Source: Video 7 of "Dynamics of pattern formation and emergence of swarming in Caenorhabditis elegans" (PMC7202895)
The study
The authors put thousands of C. elegans together near bacterial food on agar plates, film how they distribute and move as a group, and test how oxygen, worm density, the bacterial lawn and the worms' oxygen sensitivity affect this, with experiments and a mathematical model.

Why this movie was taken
It tests ambient oxygen as a controllable factor. The worms are N2, the laboratory reference strain, filmed from above with a CMOS camera and zoom lens. There is a single greyscale view with no fluorescent marker. In the general protocol, washed worms are placed on a plate seeded with E. coli OP50, inside a plexiglass chamber fed with an O2/N2 mixture; oxygen starts at 21%, is lowered in steps about ten minutes apart, then raised again. The steps in this file may differ, so follow the printed values. The green label gives O2 in percent, apparently the set ambient level; the white label is a clock, apparently h:min:s, from 00:00:00 to 01:02:05. No scale bar is given.

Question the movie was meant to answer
Does a group of N2 worms on food change when ambient oxygen changes, and if so, how and at which levels?

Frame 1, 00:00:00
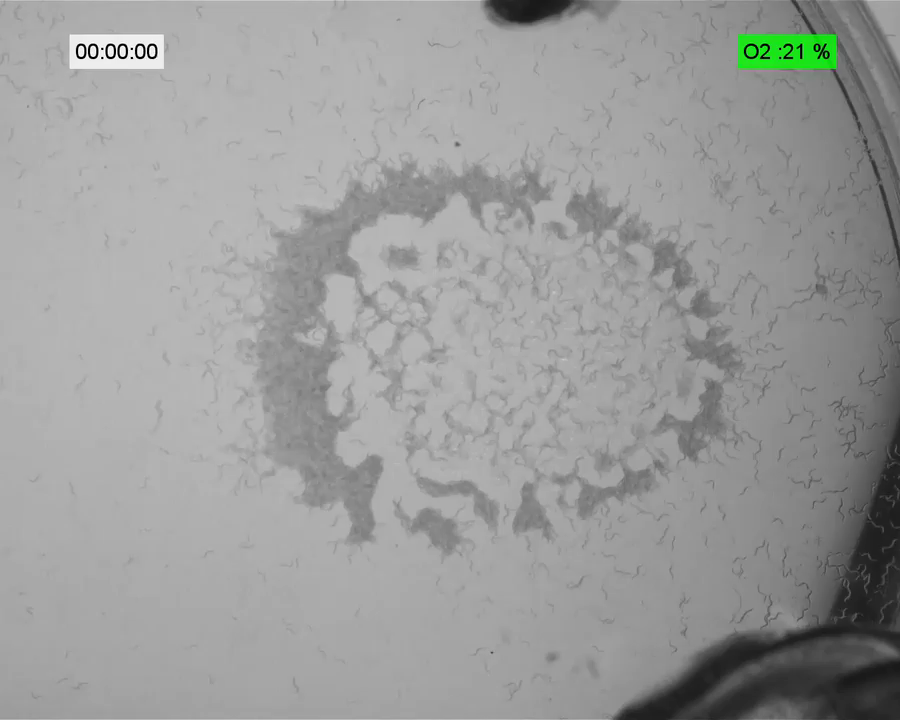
The system is a crowd of N2 *C. elegans* and the *E. coli* OP50 they graze on, coupled through food and oxygen. Bacteria and worms both respire, so where they are dense, oxygen use can outpace diffusion and local levels can fall below the set ambient value. From other work, worms sense oxygen partly through the URX, AQR and PQR neurons, whose soluble guanylate cyclases (GCY-35/GCY-36) respond to rising oxygen, and they tend to avoid both very high and very low levels. N2 carries a high-activity form of the neuropeptide receptor NPR-1 that dampens this response on food, so N2 usually feeds alone at low density. Lowering ambient oxygen tests whether oxygen nonetheless controls grouping in a dense crowd.

At 21% oxygen, the worms are already grouped: a packed belt, broad on one flank and broken into clumps on the other, surrounds an interior of loose strands and single worms separated by gaps. Stragglers are scattered across the surrounding agar. The belt probably follows the lawn's border, where bacteria are typically thickest, although the lawn itself cannot be made out. Food and local oxygen depletion could both hold worms there; one frame cannot separate them or show speed.

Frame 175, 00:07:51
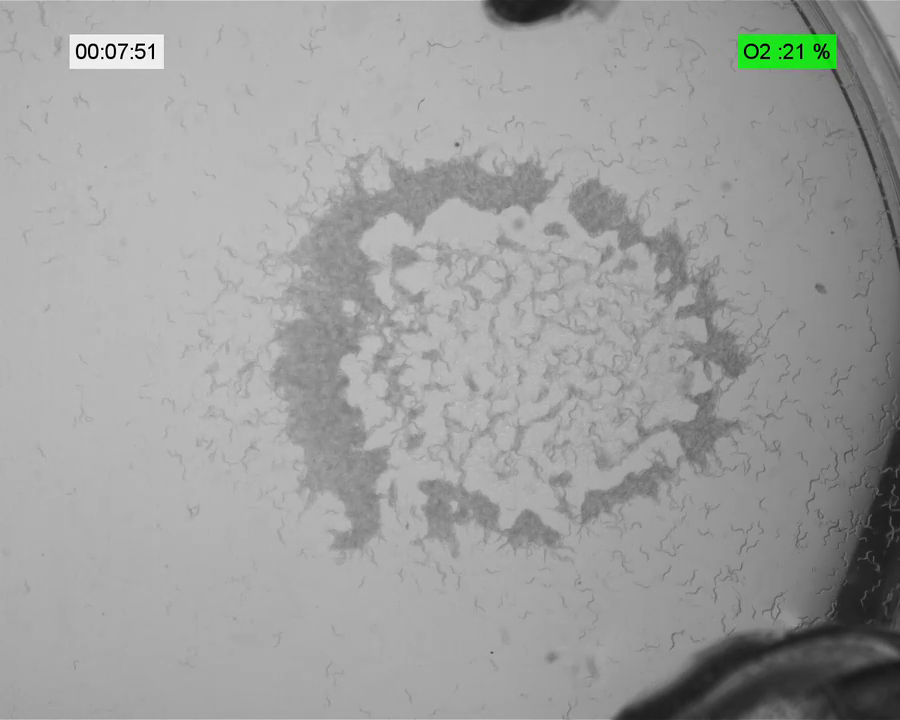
The crowd keeps its packed state at constant 21% oxygen while remodelling slowly, so this interval gives the baseline against which later oxygen steps must be judged. The broad flank of the belt creeps inward: both its outer and inner margins shift toward the interior by roughly a third of its width, with loose worms fringing the trailing side. Such a drift would fit worms grazing down the bacteria and following a receding food edge, which refines the earlier idea that the belt simply marks the lawn's border. Local oxygen gradients could also steer it, and neither bacteria nor oxygen is visible here.

Neighbouring clumps on the lower flank join, while a gap opens in the upper belt, so worms are exchanging and rearranging within a persistent group. Inside the ring, worms gather into somewhat coarser strands with clearer gaps, probably through contacts and shared feeding patches. N2's grouping therefore needs no drop in ambient oxygen.

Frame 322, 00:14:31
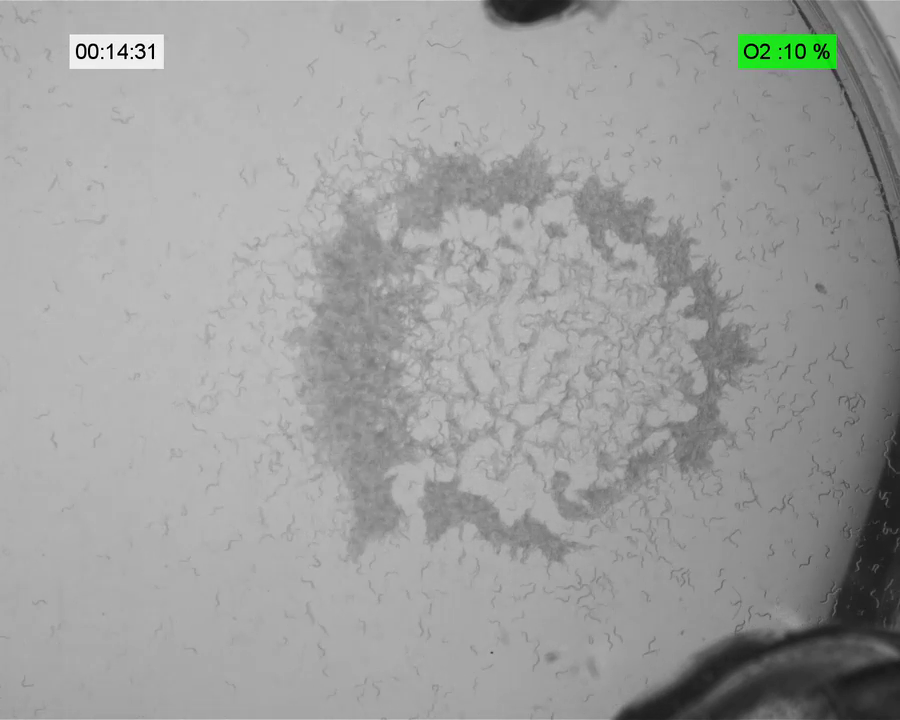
The broad flank of the belt loosens within about a minute of ambient oxygen falling to 10%, because its worms move faster and spread over their inner neighbours. Until then, at 21%, the flank keeps its sharp margins and continues creeping inward. Its worms already change place between samples 16 s apart, while the interior strands and the clumps opposite hold nearly the same shapes. The label changes at 00:13:09. By 00:14:31 the broad flank is mottled and frayed, and the boundary of the restless zone has jumped inward by about half a flank width. Its upper corner has broken into single worms, whereas the opposite clumps and most interior strands stay nearly still.

Within a swarm in the same study's probe recording (Video 3), oxygen read only about 0.2% under 20% ambient air, so the thick flank may already be hypoxic at 21%; halving the supply probably deepens and widens that zone, and in other work feeding worms switch to rapid movement in acute hypoxia, near 1% (PMC9249223). Alternatively, 10% lies within the preferred 5-12% range (PMC4072718), so open agar is no longer aversive. Inward drift alone would not readily explain the sudden jump.

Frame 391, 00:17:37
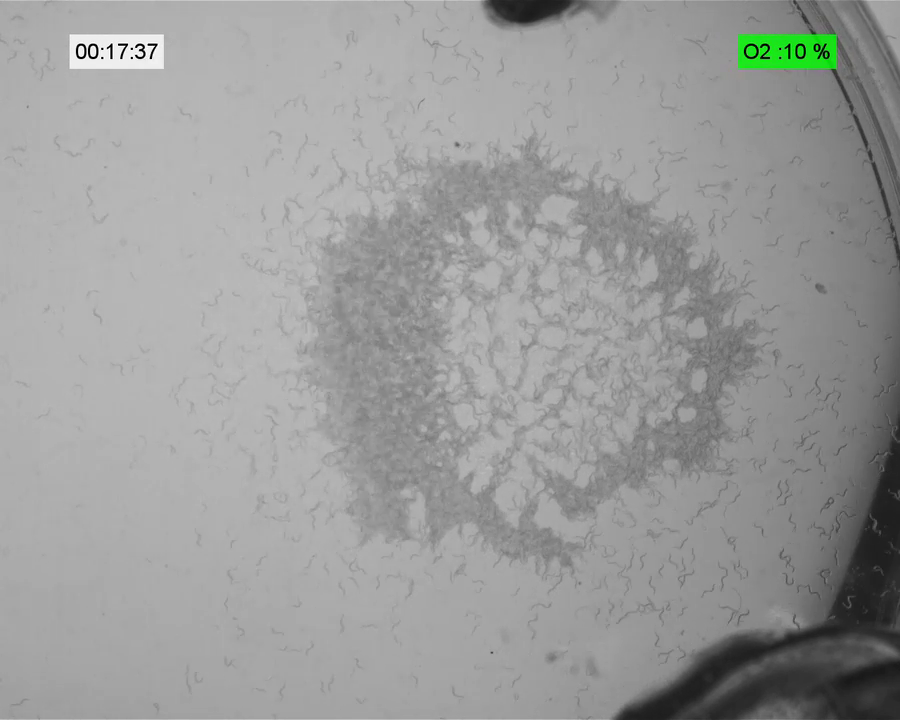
The crowd at 10% oxygen spreads into a wider, looser and better connected band instead of breaking up. The broad flank's restless worms advance over the interior strands faster than its rear withdraws: the inner edge moves inward by about a third of the flank's width, while the outer edge keeps retreating by about a seventh. The flank therefore widens by roughly a fifth and becomes porous. The strands ahead stay nearly still until it reaches them. Along the opposite flank, compact clumps extend strands inward that join around small open pockets. The upper gap is bridged by about 00:16, and the lower gap narrows to a slit more gradually.

Because the spread is inward, with no rise in stragglers outside, simple relief from aversive open agar explains it poorly. Remaining bacteria inside the ring probably hold worms there. The advance is fastest in the first three minutes after the step, several times the pace at 21%, and then slows, which fits an oxygen-driven boost added to grazing drift. Faster movement in the oxygen-poor flank probably weakens the trapping that kept it dense.

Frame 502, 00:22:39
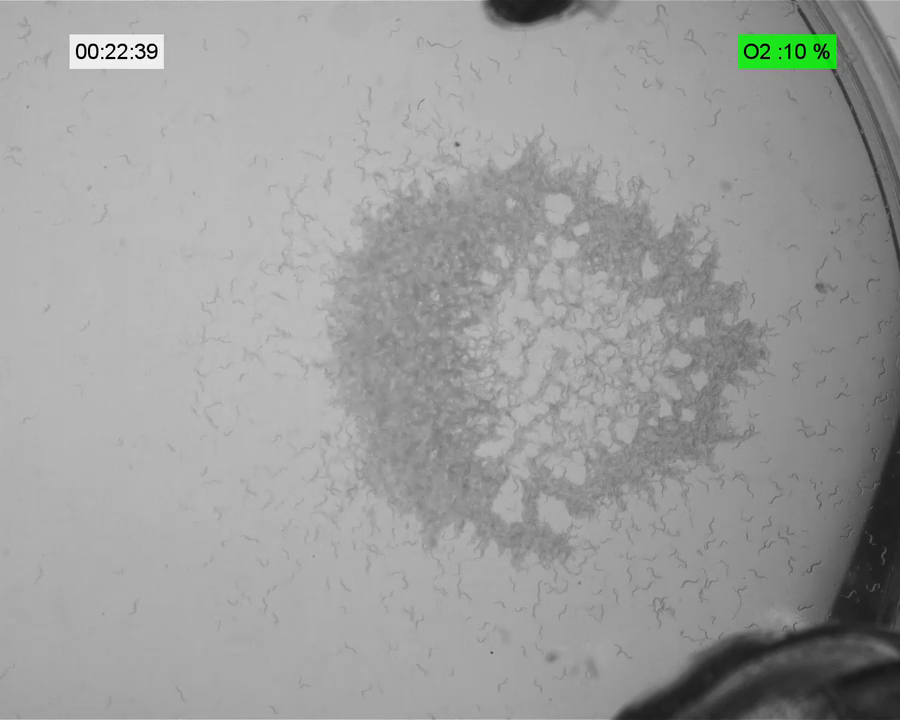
At a steady 10% oxygen, the broad flank keeps travelling inward as a restless band that is still slowly widening. Its outer margin retreats by about a sixth of its width while its inner margin advances by nearly a third, so the band gains about a seventh in width. The inner advance is now slower than in the first minutes after the step, but still faster than at 21%. The worms most plausibly exhaust bacteria at the rear and stay where food remains ahead, leaving loose stragglers on the trailing side. The band stays mottled, so it can migrate without regaining the tight packing seen at 21%.

The opposite flank behaves differently: its outer edge barely moves while worms fill in around its inner pockets, and its clumps and the interior strands still hold their shapes from sample to sample. The upper belt also fills its bays, and the interior shrinks into a finer mesh of strands. The same ambient 10% thus leaves thin parts of the crowd nearly still and the thick part moving, which fits local oxygen depletion by the dense flank. Because ambient oxygen was constant, the step alone cannot explain this continued asymmetric drift; food probably sets its direction.

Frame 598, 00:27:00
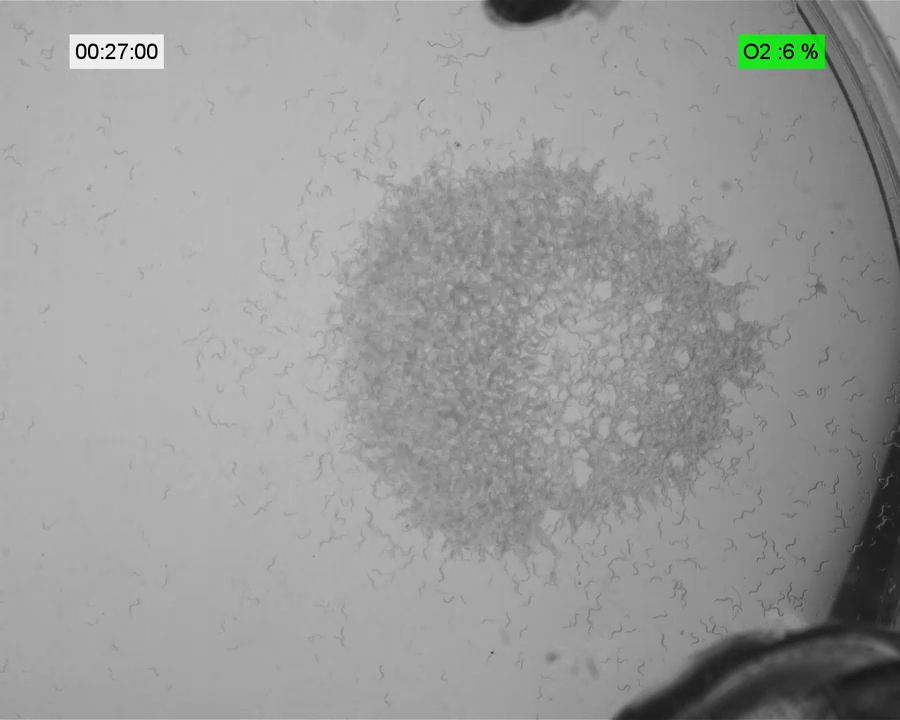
The crowd evens out its density after ambient oxygen drops to 6%, turning from a ring toward a nearly filled disc. The label changes at 00:23:09, when the ring is still little altered. From about 00:24 to 00:25 the broad flank becomes coarser and more porous, then its restless inner edge sweeps across the strands, about twice as fast as in the preceding minutes. By 00:27 the flank is roughly a third wider, while its outer edge has retreated only slightly. The pockets in the upper and lower belt close too, leaving a smaller mesh off-centre. Worms outside the flank also begin to stir: the strands, the lower belt and the opposite clumps hold their shapes less well than at 10%.

This repeats the response to 10%, strengthening the case that oxygen drives the widening, although grazing drift still contributes to its direction. Crowded worms probably meet the lowest oxygen and move most, so they spread into sparser areas; in other work, feeding worms speed up in acute hypoxia (PMC9249223, a shift from 7% to about 1%). With no rise in stragglers outside, remaining food probably still confines them. Local oxygen is not measured here.

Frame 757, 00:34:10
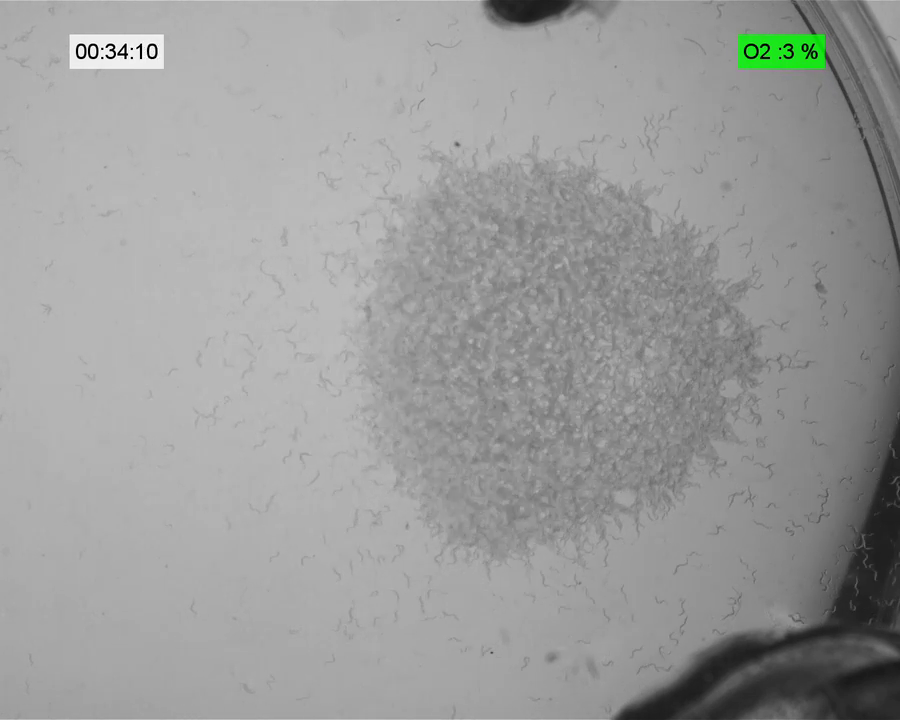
The crowd completes its change from ring to disc while oxygen is still at 6%, so worms now cover the whole patch at nearly even density. The sparse, off-centre mesh fills progressively: its pockets shrink through 00:29, break into small openings by about 00:31, and have mostly gone by 00:33. Only a few small holes remain, near the margin opposite the broad flank. The broad flank's outer edge retreats by a small fraction of the disc's diameter, while the opposite edge stays almost fixed, so the drift persists. Movement is less even than density: most of the disc is restless, but an off-centre remnant and the opposite rim are still comparatively quiet at 00:33.

Probably the dense crowd depletes its own oxygen, so its worms keep moving and spreading into thinner parts. Yet a grazing front reaching the far side would also close the ring, so this plateau alone cannot separate the two.

The label drops to 3% at 00:33:06, and within about a minute the response begins: the quiet remnant has become almost as restless as the rest, and the opposite rim starts to stir, although the outline has hardly changed. That speed favours oxygen over slow grazing for the rise in movement.

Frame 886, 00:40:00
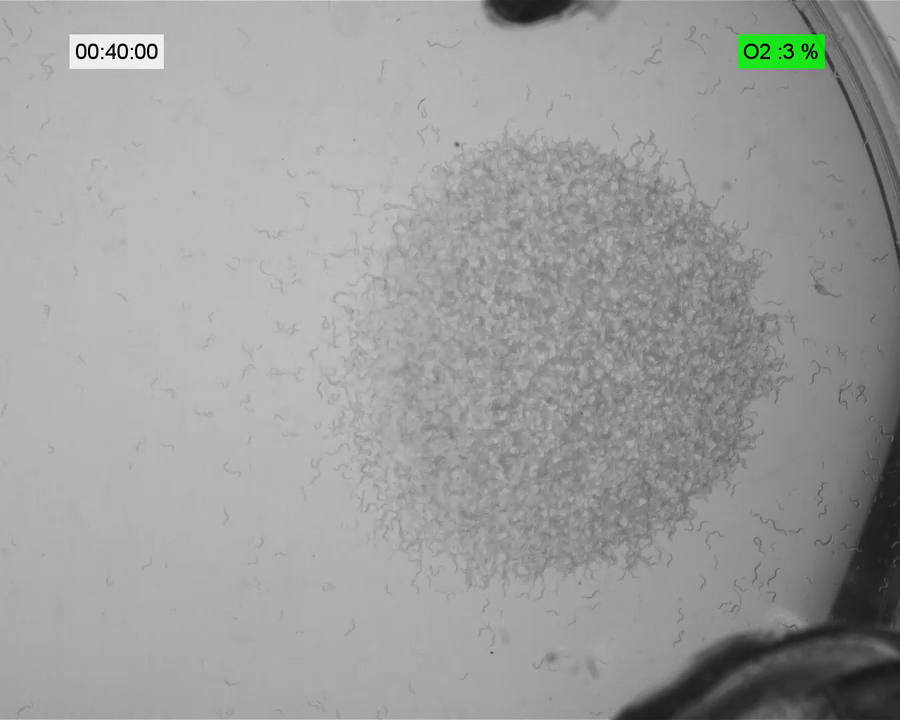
The crowd becomes restless throughout at 3% oxygen and expands outward, spreading beyond its former margins instead of just filling internal gaps. By about 00:36 the last quiet worms, along the rim opposite the broad flank, are also moving, and the small holes and bays there close, rounding the disc. By 00:40 the disc has grown by roughly a tenth across the drift axis but hardly at all along it, and it covers about a tenth to a seventh more agar. On the former broad flank only a loose fringe of worms slips back a little over agar the crowd had left; the denser part behind it thins and goes on retreating, so the densest worms now lie toward the opposite flank.

Grazing drift cannot readily explain spreading on the three other sides, so this strengthens the case for an oxygen effect. Probably, respiration makes the crowded interior nearly anoxic and its worms move toward less depleted agar. The sensor is not revealed here; in other work, escape from about 1% oxygen needs neither BAG nor URX neurons (PMC9249223). Food may still hold worms nearby, since they keep a cohesive disc and stragglers do not increase, but it no longer fixes the margin.

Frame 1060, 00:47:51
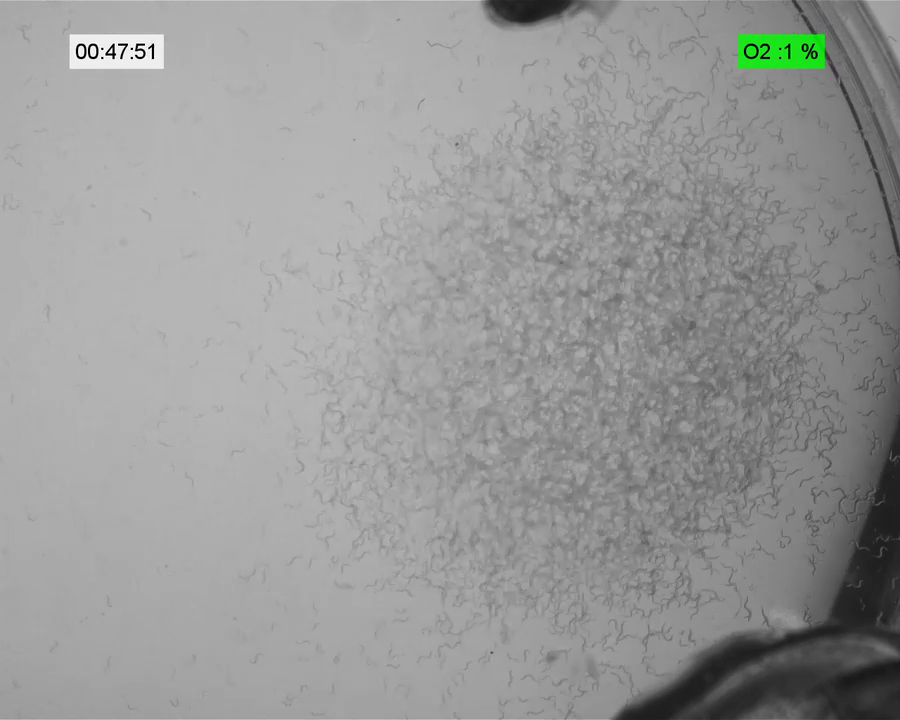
The crowd starts to disperse when ambient oxygen reaches 1%, and many worms now leave it for open agar. At 3% the disc holds nearly constant through 00:42:36, so the earlier expansion had largely levelled off. The label changes at 00:43:06. The margin frays only slightly by 00:45:18, then worms move outward above and below by 00:46:29. By 00:47:51 a broad halo of separate worms surrounds a porous remnant, densest opposite the former broad flank.

This is the first clear loss of cohesion: food no longer holds many worms, whereas at 10% and 6% they mostly redistributed within the patch. Because the whole disc was already restless at 3%, movement alone does not explain the loss; probably even the agar outside is now so low in oxygen that worms no longer turn back or settle. In other work, feeding worms at about 1% turn and then switch to sustained forward runs, without needing BAG or URX neurons (PMC9249223). Food depletion could contribute, but the abrupt change after a stable plateau favours oxygen. Fewer worms spread past the former broad flank, perhaps because fewer were there. The outward spread shows that worms still crawl at 1%, so general hypoxic arrest has not set in.

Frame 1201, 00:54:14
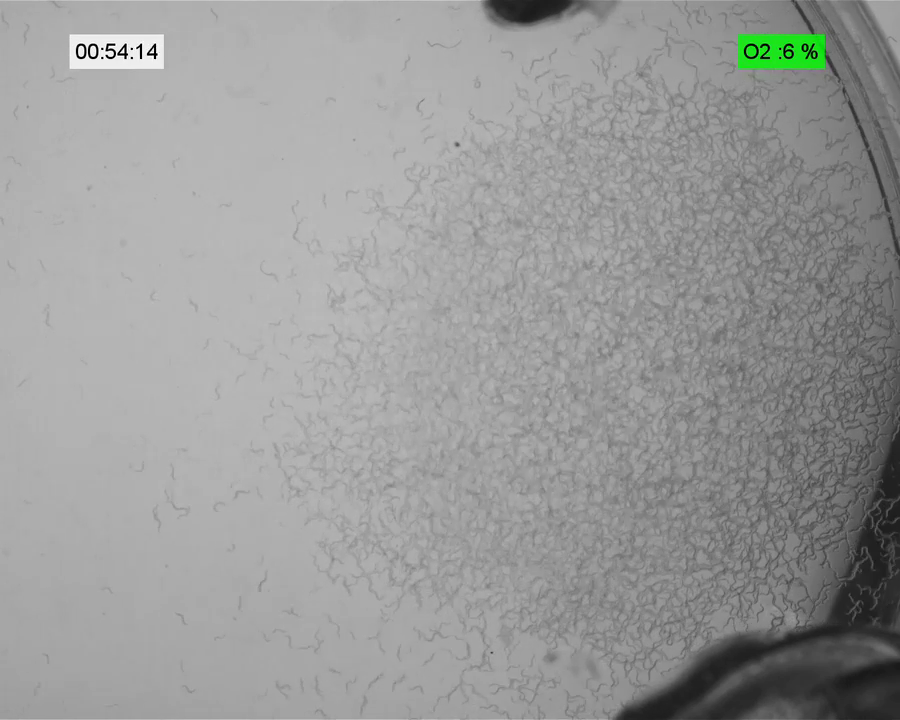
The crowd finishes dispersing at 1% oxygen as a broad, thin sheet, and then its worms almost stop when oxygen returns to 6%. Most of the advance comes before about 00:51, and the dense remnant dissolves as worms fill the open agar toward the dish wall and, less far, above and below. The former broad flank gains little ground, so dispersal is lopsided, and worms stay mostly in one continuous population, as if spreading down a crowding gradient. They keep moving throughout: their arrangement is renewed within 16 s. The front slows before oxygen rises, perhaps because thinning relieves local depletion; the dish wall may also limit it.

The label returns to 6% at 00:53:09. Within about half a minute the sheet begins to slow, everywhere at nearly the same time, and by 00:54:14 worms look crisp in a fine, even mesh because many now hold their positions between samples; no clumps have re-formed. Such prompt, sheet-wide slowing points to oxygen, not food, as the switch for movement. At the earlier 6% step the dense crowd stayed restless, whereas this thin sheet settles; probably sparse worms deplete little oxygen and feel something closer to the ambient level.

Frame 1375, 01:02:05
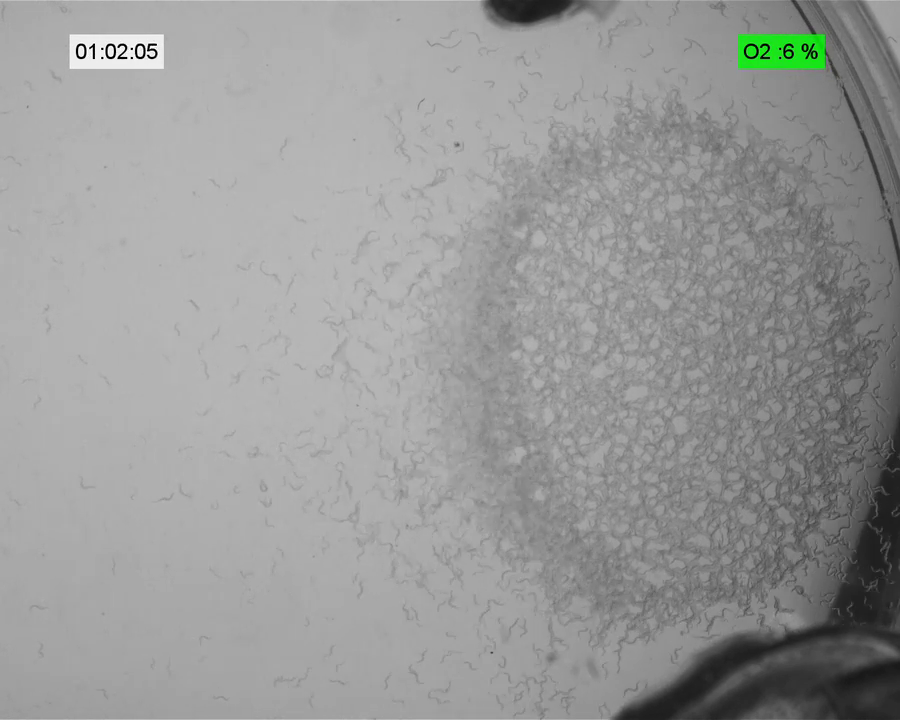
The crowd regroups only partly at a steady 6% oxygen: worms stay settled across most of the sheet while its margins sharpen and condense. By 00:55 nearly all the sheet is almost motionless, and its interior remains so, opening into a slightly coarser net of strands and pockets. Worms draw back first on the side of the former broad flank: by about 00:56 a boundary separates the sheet from thinning outliers, and by 00:58 it is a dense rim. The rim thickens, extends around the upper and lower margins and creeps inward, and as it becomes dense its worms grow restless again beside the still mesh. The opposite margin withdraws from near the dish wall more slowly. The resulting oval remains about a third larger than the disc at 3%.

Relief from hypoxia probably lets worms settle and feed again, which argues against food exhaustion as the main cause of dispersal. The still mesh and moving rim under one ambient level fit local density setting how much oxygen worms feel, and the earlier 6% crowd, denser and restless, fits the same rule. The rim's inward drift again fits grazing, although bacteria and local oxygen remain unseen.

